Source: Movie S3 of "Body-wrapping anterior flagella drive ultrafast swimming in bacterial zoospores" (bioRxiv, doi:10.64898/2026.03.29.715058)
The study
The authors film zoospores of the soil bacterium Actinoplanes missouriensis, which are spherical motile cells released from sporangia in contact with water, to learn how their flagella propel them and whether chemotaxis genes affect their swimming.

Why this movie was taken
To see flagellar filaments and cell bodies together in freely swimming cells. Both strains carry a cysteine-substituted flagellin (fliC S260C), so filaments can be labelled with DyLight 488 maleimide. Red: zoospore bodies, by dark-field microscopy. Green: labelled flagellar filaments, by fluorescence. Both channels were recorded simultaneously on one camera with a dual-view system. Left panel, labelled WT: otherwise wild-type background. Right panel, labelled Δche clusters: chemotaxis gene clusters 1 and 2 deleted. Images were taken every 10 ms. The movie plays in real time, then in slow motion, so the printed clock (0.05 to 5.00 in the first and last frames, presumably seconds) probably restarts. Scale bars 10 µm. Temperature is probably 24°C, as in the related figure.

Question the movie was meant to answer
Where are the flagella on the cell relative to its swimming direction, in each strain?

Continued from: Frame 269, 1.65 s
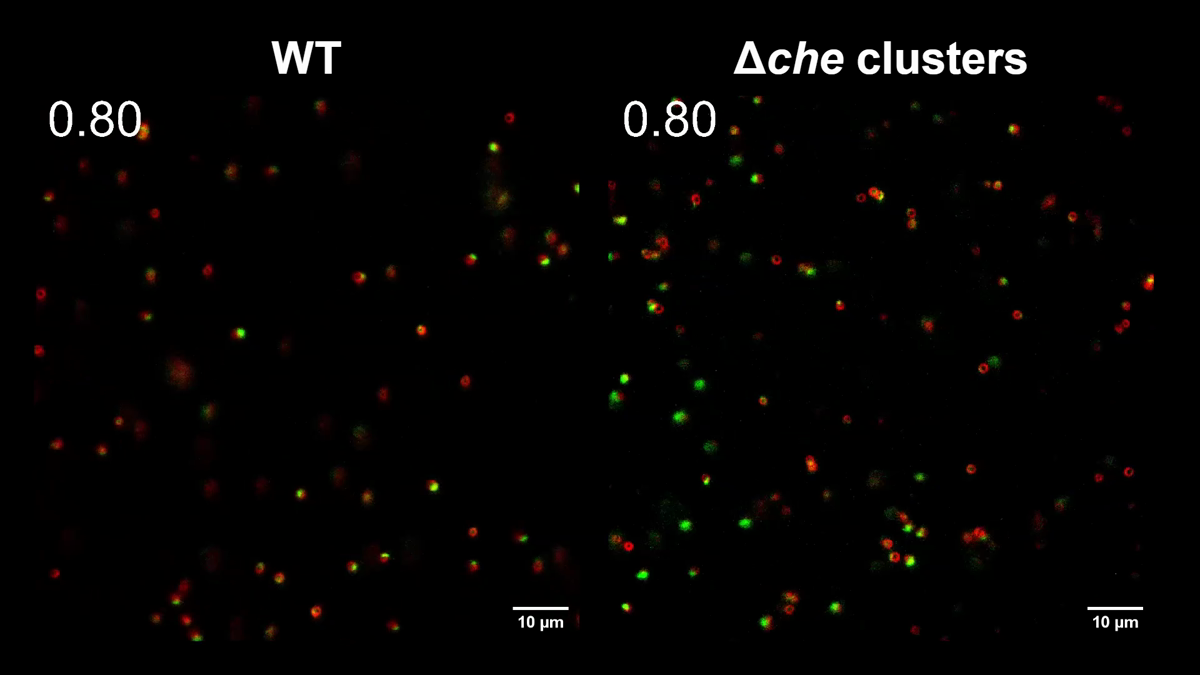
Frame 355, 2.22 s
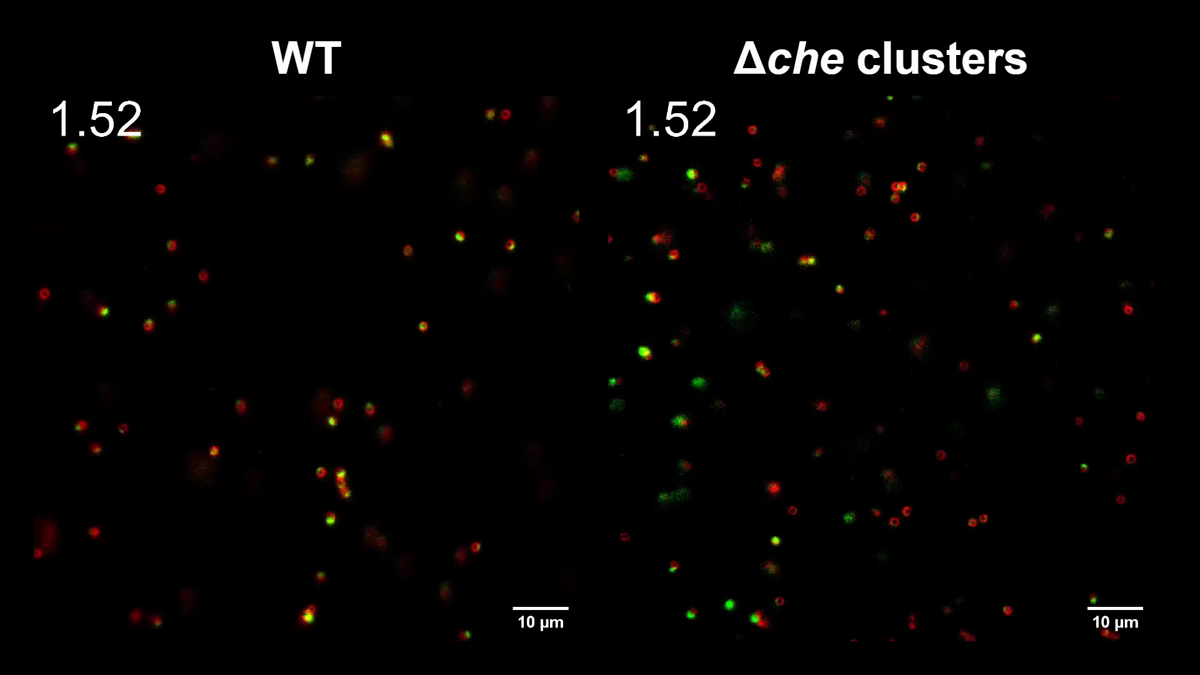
Wild-type flagella keep pulling from the front as the cell steers. One zoospore near the edge of its field swims about 24 µm in 0.6 s along a curve, roughly 40 µm/s, and its tuft stays on the leading side as its heading bends. The tuft-body axis apparently turns with the path, so no switch from pulling to pushing is needed. The joined row refocuses and covers about 35 µm at nearly 50 µm/s, its long axis swinging round with its course, as expected if unequal thrust from several tufts turns a rigid chain.

Δche cells do the same: every mutant track above 20 µm/s with a readable tuft is mostly tuft first in this interval. One filament-bright cell swims about 21 µm at 40 µm/s with its patch slightly ahead of the body it overlaps, and another crosses over 30 µm at about 70 µm/s. A linked mutant pair advances at some 40 µm/s with filaments on both bodies, so joined cells also share thrust without che clusters 1 and 2. A nearly stationary mutant keeps its tuft mostly on one side, probably while attached.

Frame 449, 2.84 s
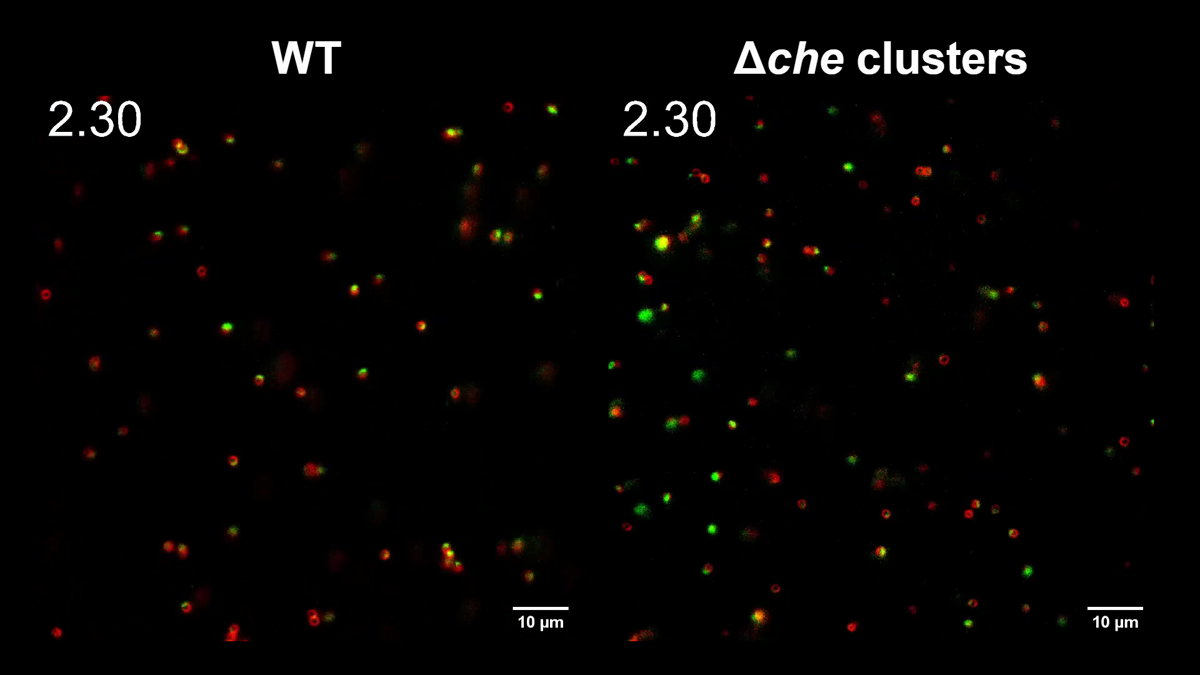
Flagella lead a Δche zoospore round bends, so curved swimming with front-pulling tufts does not require che clusters 1 and 2. One mutant covers about 21 µm in 0.8 s on the printed clock, near 27 µm/s, and its tuft swings to face each new heading. Faster mutants, at about 50 and 67 µm/s along nearly straight paths of close to 30 µm, also carry the filament patch on the leading edge.

A wild-type cell turns over about 100° in 0.5 s while still travelling at roughly 25–30 µm/s, without stopping or backing up. Near the end of the interval it slows to about 12 µm/s as it begins another turn. Uneven thrust or a brief loss of coordination among its filaments could explain this. Another creeps about 6 µm with its tuft apparently in front in several views.

Many slow mutant cells and clumps shift in the same direction at about 2 µm/s while a few stay fixed, suggesting weak fluid drift past attached cells. The slowest mutants may therefore be partly passive, whereas cells moving above 20 µm/s far outrun it and report tuft polarity reliably.

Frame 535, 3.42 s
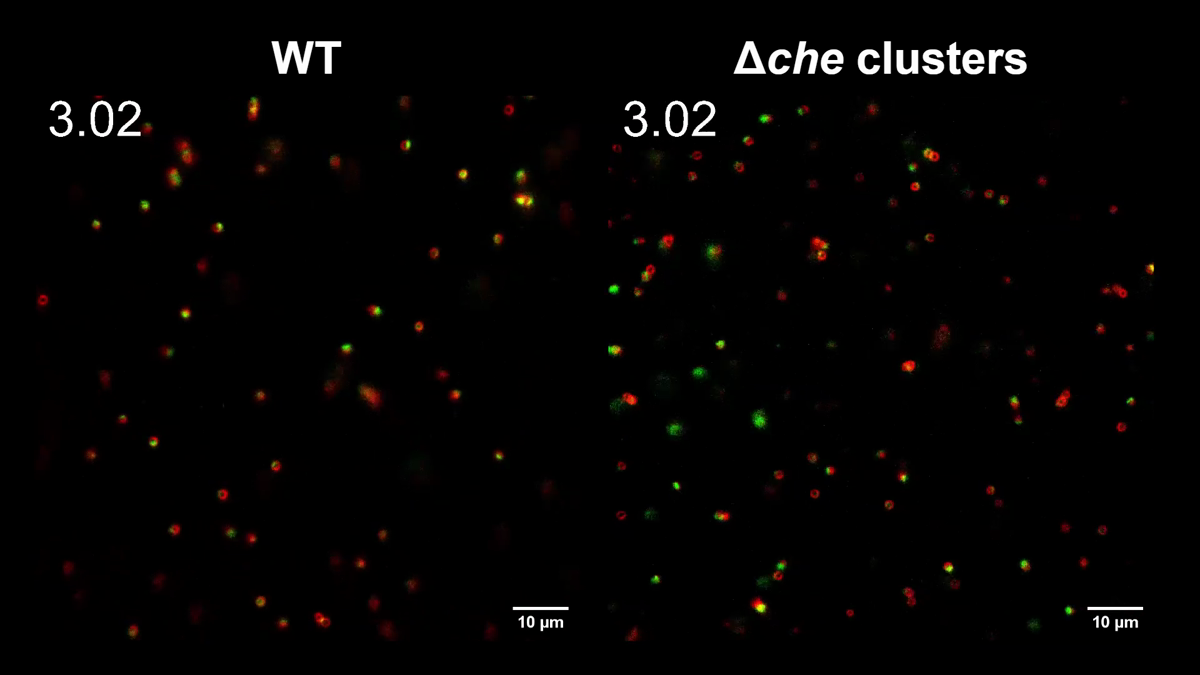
Wild-type flagella pull from the front at full speed, and one cell shows this clearly in almost every view. Its tuft caps the advancing side, body directly behind, as it covers about 22 µm in 0.46 s on the printed clock, a steady 48 µm/s or so. Drag on so small a body demands constant torque, so its motors probably hold one rotation mode throughout.

A second wild-type cell averages about 43 µm/s along a wavering path of roughly 30 µm. Its tuft tilts toward the flank at times but stays in the front half, as expected if the flagellated side wobbles around the heading. Two others creep only 5–6 µm, tufts mostly forward, so weak thrust can have the same polarity. Attached neighbours remain fixed.

Fast Δche cells show the same arrangement. One swims about 33 µm in 0.65 s, near 52 µm/s, with a small filament patch on its leading edge as it curves, and all the mutant tracks above 20 µm/s with a readable tuft are mostly tuft first. Several slow mutant cells and a pair again drift together at roughly 2 µm/s, while one clump stays nearly in place.

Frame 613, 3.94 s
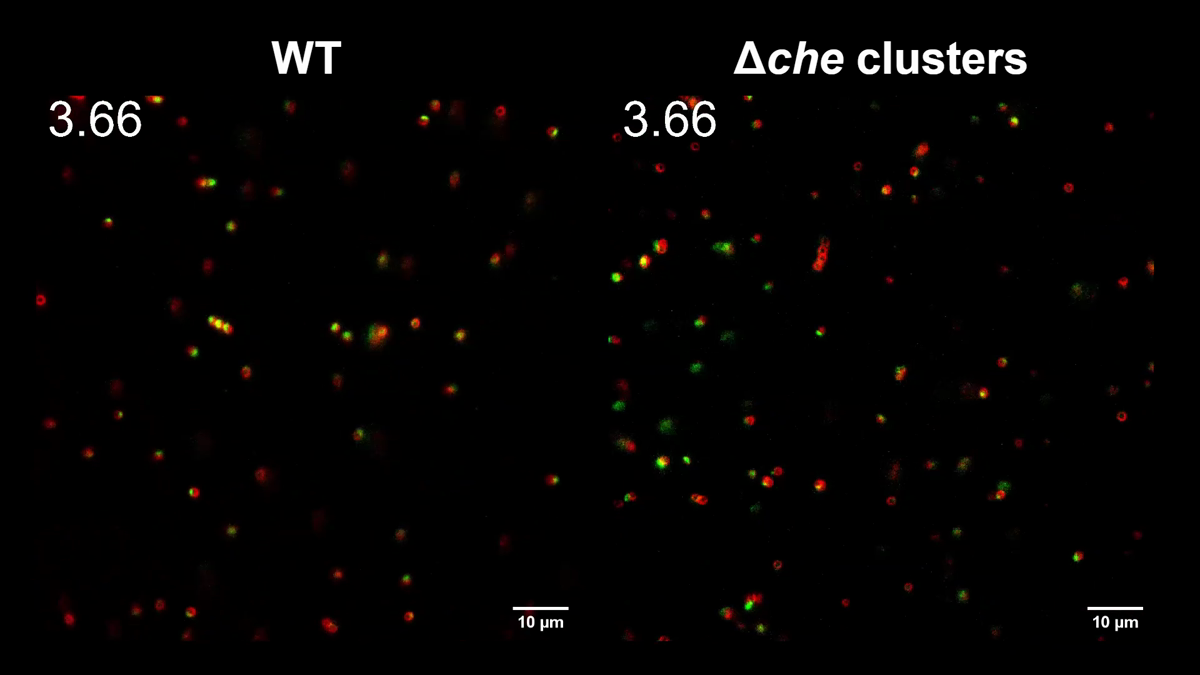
Wild-type zoospores keep their flagella in front even as they change course, and one slow cell shows this directly. Its tuft faces the direction of travel as it advances about 2 µm, then swings through roughly 90° with the path and leads again for another 4–5 µm. The whole cell therefore probably reorients while its motors keep pulling. At least three neighbours or clusters creep about 4–6 µm in 0.64 s on the printed clock, each mostly toward its own tuft but on different headings. Uniform drift cannot explain that, so slow wild-type cells can inform on polarity after all.

The joined row of three wild-type bodies covers about 30 µm at some 46 µm/s, travelling nearly lengthwise. Filament signal often favours its leading end, suggesting that several tufts pull together.

A Δche single swims at about 60 µm/s with its filament patch ahead of its body in almost every image, and the other fast mutants with readable tufts agree. A mutant clump, in contrast, hardly travels but turns to reveal a row of about four bodies with little filament signal. Joined cells without coordinated tufts may generate little net thrust.

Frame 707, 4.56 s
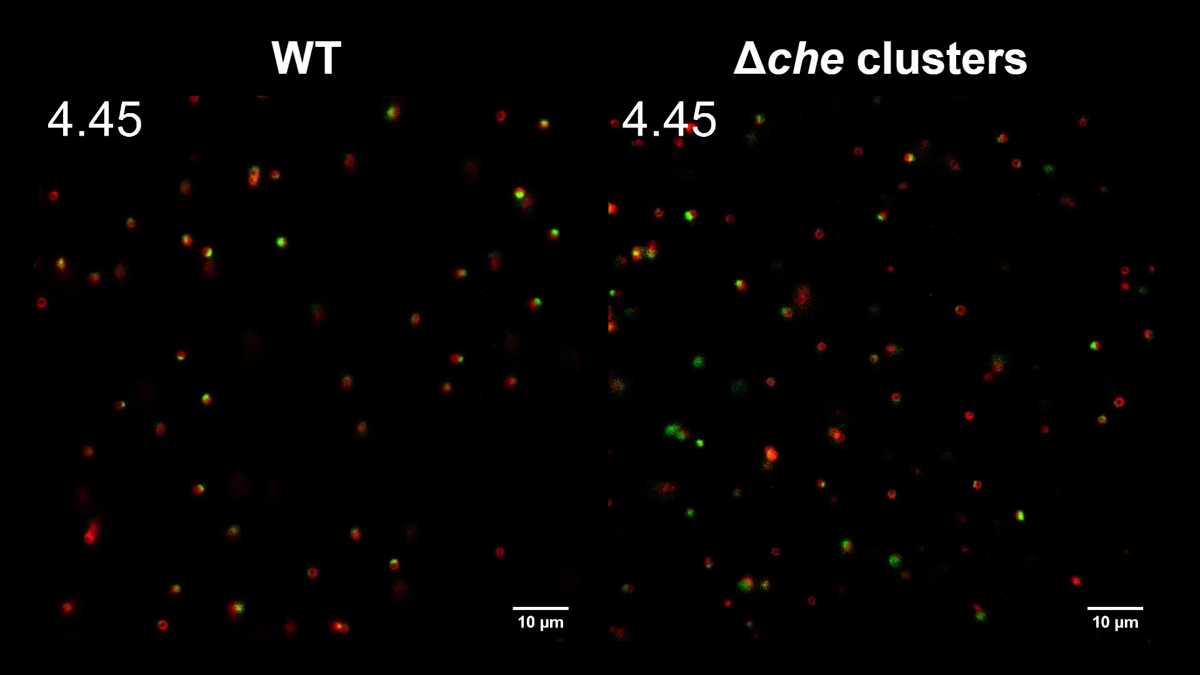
Flagella keep wild-type zoospores moving through turns. One travels about 21 µm in 0.5 s on the printed clock, near 40 µm/s, then bends by roughly 50°, and its tuft swings with it and stays toward the front. A filament-bright cell curves through about 23 µm at 29 µm/s, tuft and body largely overlapping. A slower cell's tuft swings from one flank to the other as its creep reverses, suggesting it turned around rather than switched to pushing, although it moves under 3 µm.

A linked wild-type pair advances about 9 µm with its filaments first at the leading end, then rotates crosswise, probably because its tufts pull unequally.

In the mutant, single cells again pull from the front: one swims steadily at about 37 µm/s with its tuft ahead, as do nearly all fast Δche cells with readable tufts. The Δche row, nearly stationary before, now moves about 8 µm while blurring. It heads against the shared drift of slow neighbours, so its own flagella must be working. The body at its trailing end stays behind, so only about three move on; it may have separated, or merely have been lying against the row.

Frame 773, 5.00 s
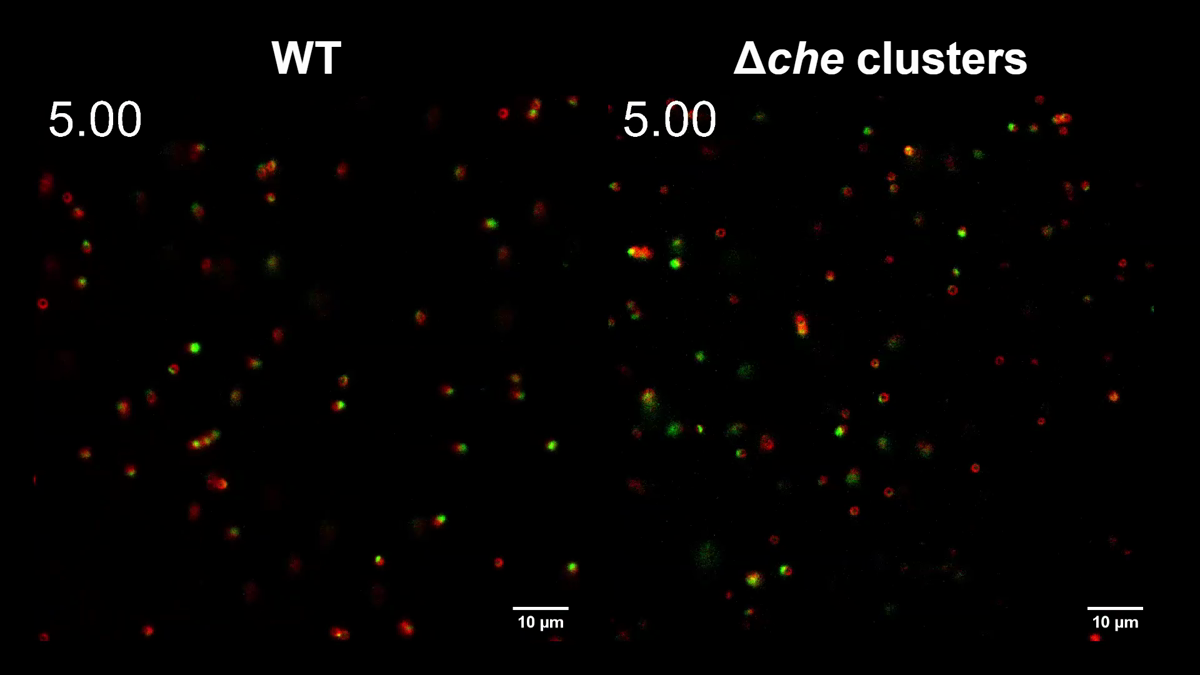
Wild-type flagella pull from the front through a bend to the end of the recording. One filament-bright zoospore covers about 17 µm in 0.55 s on the printed clock, some 31 µm/s, as its heading turns. Its tuft moves round with the path and stays ahead of the body, so steering needs no reversal. A slower cell advances about 6 µm tuft first, while a bare body stays fixed, probably attached.

A joined wild-type row travels about 28 µm, near 50 µm/s. As it focuses, filament signal appears on several bodies, not only the leading one, suggesting shared thrust.

A Δche single gives the clearest fast mutant case: it swims about 40 µm in 0.47 s, near 85 µm/s, bending on the way, with its bright tuft on the leading side. A linked Δche group also reaches about 60 µm/s, but its filament signal often lies beside or behind a leading bare body, so joined cells are the exception to the tuft-first rule.

Overall, front-pulling tufts are the normal arrangement in both strains: nearly all tracks above 20 µm/s with a readable tuft are mostly tuft first, and the few exceptions are linked cells. Che clusters 1 and 2 are not needed for this polarity.

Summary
Actinoplanes zoospores swim by rotating flagellar filaments gathered in a one-sided tuft. Drag on the turning filaments pulls the body, and movement at this scale requires continuous thrust. Both strains carry such tufts at the start (label 0.05 s). The slow-motion footage (label 1.02 s onward) replays the same images as the real-time part (to label 0.84 s, clock 5.00), so it adds detail rather than independent cells. Single cells of both strains swam at about 20–80 µm/s with the tuft ahead, along straight and curved paths, and the tuft swung with the body through bends (wild type: labels 2.22, 3.94 and 5.00 s; Δche: 1.65, 2.84 and 5.00 s). Strong propulsion therefore does not require che clusters 1 and 2. Slow or fixed cells occurred in both strains; attachment or weak motors could explain them, and many slow mutants also drifted together at about 2 µm/s.

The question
The flagella are at the front in both strains. Among tracks with a readable tuft and more than 20 µm/s, the tuft was mostly ahead of the body in 116 of 119 in wild type and 154 of 157 in Δche (some cells contribute more than one track). The tuft led in about 95–96% of the individual images, by roughly 0.3–0.4 µm whatever the speed, whereas nearly stationary cells showed almost no preference. All six exceptions were members of linked pairs or rows. Clear examples are a 48 µm/s wild-type cell (label 3.42 s) and mutants at about 52 µm/s (3.42 s) and 85 µm/s (5.00 s). Front-pulling polarity therefore does not depend on che clusters 1 and 2; the third predicted che locus was not tested.

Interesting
1. Cells turned sharply without swimming backward. After isolated turns of more than 60° within about 0.15 s, the tuft was ahead again in all 40 readable wild-type cases and in 33 of 35 in Δche. Many cells slowed during the turn. Steering may come from uneven thrust or brief loss of filament coordination rather than motor reversal. Such turns were about as frequent in both strains here (roughly one per second of swimming), but tracks are short and crowded, so this movie cannot settle a steering role for the che clusters; longer tracks in dilute suspension would. Tether cells to record motor direction.

2. Joined rows or pairs swam nearly as fast as many single cells: about 45–50 µm/s in wild type, and roughly 40–60 µm/s in mutant groups. Some members were carried with their own tuft facing backward. Incompletely separated spores may disperse together by combining tufts. Travel is well supported, cooperation less so. Relate speed to cell number and tuft arrangement, and use a membrane dye to test whether the cells are truly connected.

3. Filament signal stays within about a body width of the cell. High-magnification companion movies show filaments curved along one side of the body, so they may wrap the front half rather than simply be short. A filament held against the body could pull while turning with little room. Some bodies show little signal and could be immature or have shed flagella, though focus and labelling matter. Electron microscopy for filament length, and high-speed imaging of swimming cells, would test this.

